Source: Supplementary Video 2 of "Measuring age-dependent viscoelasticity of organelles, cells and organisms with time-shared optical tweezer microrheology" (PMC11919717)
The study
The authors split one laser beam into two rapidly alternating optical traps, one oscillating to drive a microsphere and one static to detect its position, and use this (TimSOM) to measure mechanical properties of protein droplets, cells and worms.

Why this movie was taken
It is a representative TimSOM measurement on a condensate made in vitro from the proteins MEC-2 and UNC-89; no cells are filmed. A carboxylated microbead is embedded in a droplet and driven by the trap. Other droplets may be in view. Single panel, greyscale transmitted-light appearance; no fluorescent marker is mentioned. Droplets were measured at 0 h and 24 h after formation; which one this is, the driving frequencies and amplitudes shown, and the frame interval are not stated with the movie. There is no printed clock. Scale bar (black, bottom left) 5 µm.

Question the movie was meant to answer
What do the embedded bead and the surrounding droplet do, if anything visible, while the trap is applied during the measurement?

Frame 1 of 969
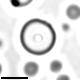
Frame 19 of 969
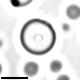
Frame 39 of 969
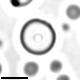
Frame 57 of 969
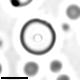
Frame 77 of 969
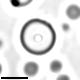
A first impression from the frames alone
The droplet rocks less at faster drive, although the load on it should rise. In the frames the whole outline shifts in the bead's rhythm by about 0.025 µm, then 0.02, then roughly 0.015 as the cycle shortens from 76 to 38 to 19 frames, while the bead's stroke falls from about 0.1 to 0.08 to 0.05 µm. If the trap's travel were constant, a bead that follows less would sit further from the trap, so the force passed through the protein to the droplet should grow. A droplet held by a simple elastic adhesion should then rock more, not less. Inference: either the drive amplitude was lowered at each step, or the adhesion to the glass is itself viscous or stiffens with rate, or the droplet is not a reporter of force on the bead. If the anchor yields, part of the apparent softness of the condensate comes from its attachment. The last value is the least certain because the shift is close to the measurement limit.

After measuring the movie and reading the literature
Droplet on glass sways ahead of its bead
In the one glass-held protein droplet filmed, the whole droplet sways by about 8 to 11 nm either side when a bead inside it is shaken by a laser trap, its swing running ahead of the bead's and shrinking slightly at faster shaking; a partly springy, partly viscous mount would explain this, but so would a lowered trap amplitude, and the movie cannot tell which.

First the limits. This is one droplet in one movie, with three drive periods. The tests that would settle the cause, the trap's position and force and a second droplet on different glass, are not in the files. The cause is therefore untested.

A bead inside a MEC-2/UNC-89 droplet is pushed by a laser trap while the droplet sits on glass. The supplement says droplets were partially attached so that the gradient force would not move them. This droplet does move. Its rim follows the drive in 3 of 3 steps, by 11.4, 9.9 and 7.7 nm either side, against about 0.5 nm off the drive period. Neighbouring droplets show 2 nm or less.

The decrease is small. All six rim measures fall at each step, but the first fall is only about 6% after neighbour subtraction, and the last step has two cycles and no significant fall of its own. The safe statement is that the sway does not grow as the drive quickens.

The first reader did not report that the rim runs ahead of the bead, by 39, about 23 and about 17 degrees. Two bead trackers agree on the lead. They disagree on the bead's stroke: the calibrated template gives 51, 38 and 24 nm, an uncalibrated centroid 35, 32 and 27 nm. With the centroid the rim's share of bead motion is flat instead of rising.

With the template values, a plain spring under constant trap travel fits badly, and so does sliding drag on a liquid droplet. The first reader's logic therefore holds under its own assumptions. A mount that is part spring and part sheared droplet fits the nine numbers at constant trap travel. But if trap travel is left free, a plain spring fits just as well, and a power-law mount fit returns a pure spring. So the viscoelastic mount rests on assuming constant amplitude. I give it about 45%, against about 30% for a lowered amplitude, which another laboratory's practice makes plausible, and about 18% for direct optical pull on the droplet.

One inference is less sensitive to these choices. If stiffness is taken from bead position alone, this condensate would appear roughly 15-30% softer than bead-minus-droplet motion implies (centroid values by hand). It assumes force passes through the bead.

An adherent cell in Video 3 does not move with its bead. Boundary bias and springs in series are known for condensates (PMC8514506); what remains new is the measured sway and lead of one surface-held droplet. It says nothing yet about the paper's other droplets or its age-dependent changes.

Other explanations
1. Trap amplitude lowered at each step, elastic mount (about 30%). FOR: a Maxwell droplet on a pure spring fits ratio and phase (chi2 2.0 for 6 numbers). Table 5 has an amplitude column (caption only). Another group used 1.0 to 0.25 µm over 0.5-40 Hz. AGAINST: the force would have to fall about 20-30% over two octaves; nothing found says the amplitude changed here.
2. Trap light pulling directly on the droplet (about 18%). FOR: the Methods name this gradient force, and it could produce a lead over the bead. AGAINST: at constant amplitude on a spring it should not fall with frequency. Not modelled, and not separable without trap records.
3. Constant amplitude with a purely elastic mount: disfavoured for bead-transmitted force (chi2 40 Maxwell, 511 Newtonian). The first reader's reasoning holds under its own assumptions. Not refitted with the centroid bead values.
4. Purely viscous mount with a Newtonian droplet: predicts no lead, disfavoured (chi2 about 247). A viscous mount with a Maxwell droplet was not fitted; by inference it would make the droplet lag.
5. Image artefact (under 7%). Zero computational crosstalk, near-still neighbours, phase different from the bead's. Optical lensing of the bead by the moving droplet was not tested and could bias bead amplitude and ratio.

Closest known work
Nearest opened: PMC8514506. It oscillates a bead inside settled condensate droplets, warns that a bead near the top or bottom boundary gives in-phase, solid-like traces, and treats droplet plus traps as springs in series for suspended droplets. Left as new here: translation of one surface-held droplet, its phase lead over the bead, and the size of the resulting bias. Neither was found in the passages read.
PMC11919717 (source, passages): says attachment prevented droplet motion.
PMC8595643 (passages): passive bead microrheology in droplets on coated glass; no droplet motion found.
PMC10635833 (passages): MEC-2/UNC-89 droplets in a dual trap, not surface-held.
PMC12289542 (passages): review; mount compliance not found.
PMC4901545 (abstract only): lock-in multi-point microrheology in networks.
Eight searches in total found no report of this case; full texts outside the open collection were not searched.

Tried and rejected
A whole-movie bead template gave an apparent change in bead stroke at one frequency (52.5 then 63.1 nm); per-segment templates give 51-52 nm, so this came from the changing bead image. Bead contrast rises throughout. The saturated centroid was not used for the fits; it is reported because it removes the rise in ratio. Fits with a pure spring at constant amplitude and with a viscous mount under a Newtonian droplet were poor. Internal flow around the bead as sole cause is disfavoured by equal motion of all sectors and the lead. The frequencies 0.125, 0.25 and 0.5 Hz at about 9.4 frames/s are inferred from the doubling sequence and the paper's 0.125 Hz start, not stated. Only every second frame was available. No tool calls remained for refits.

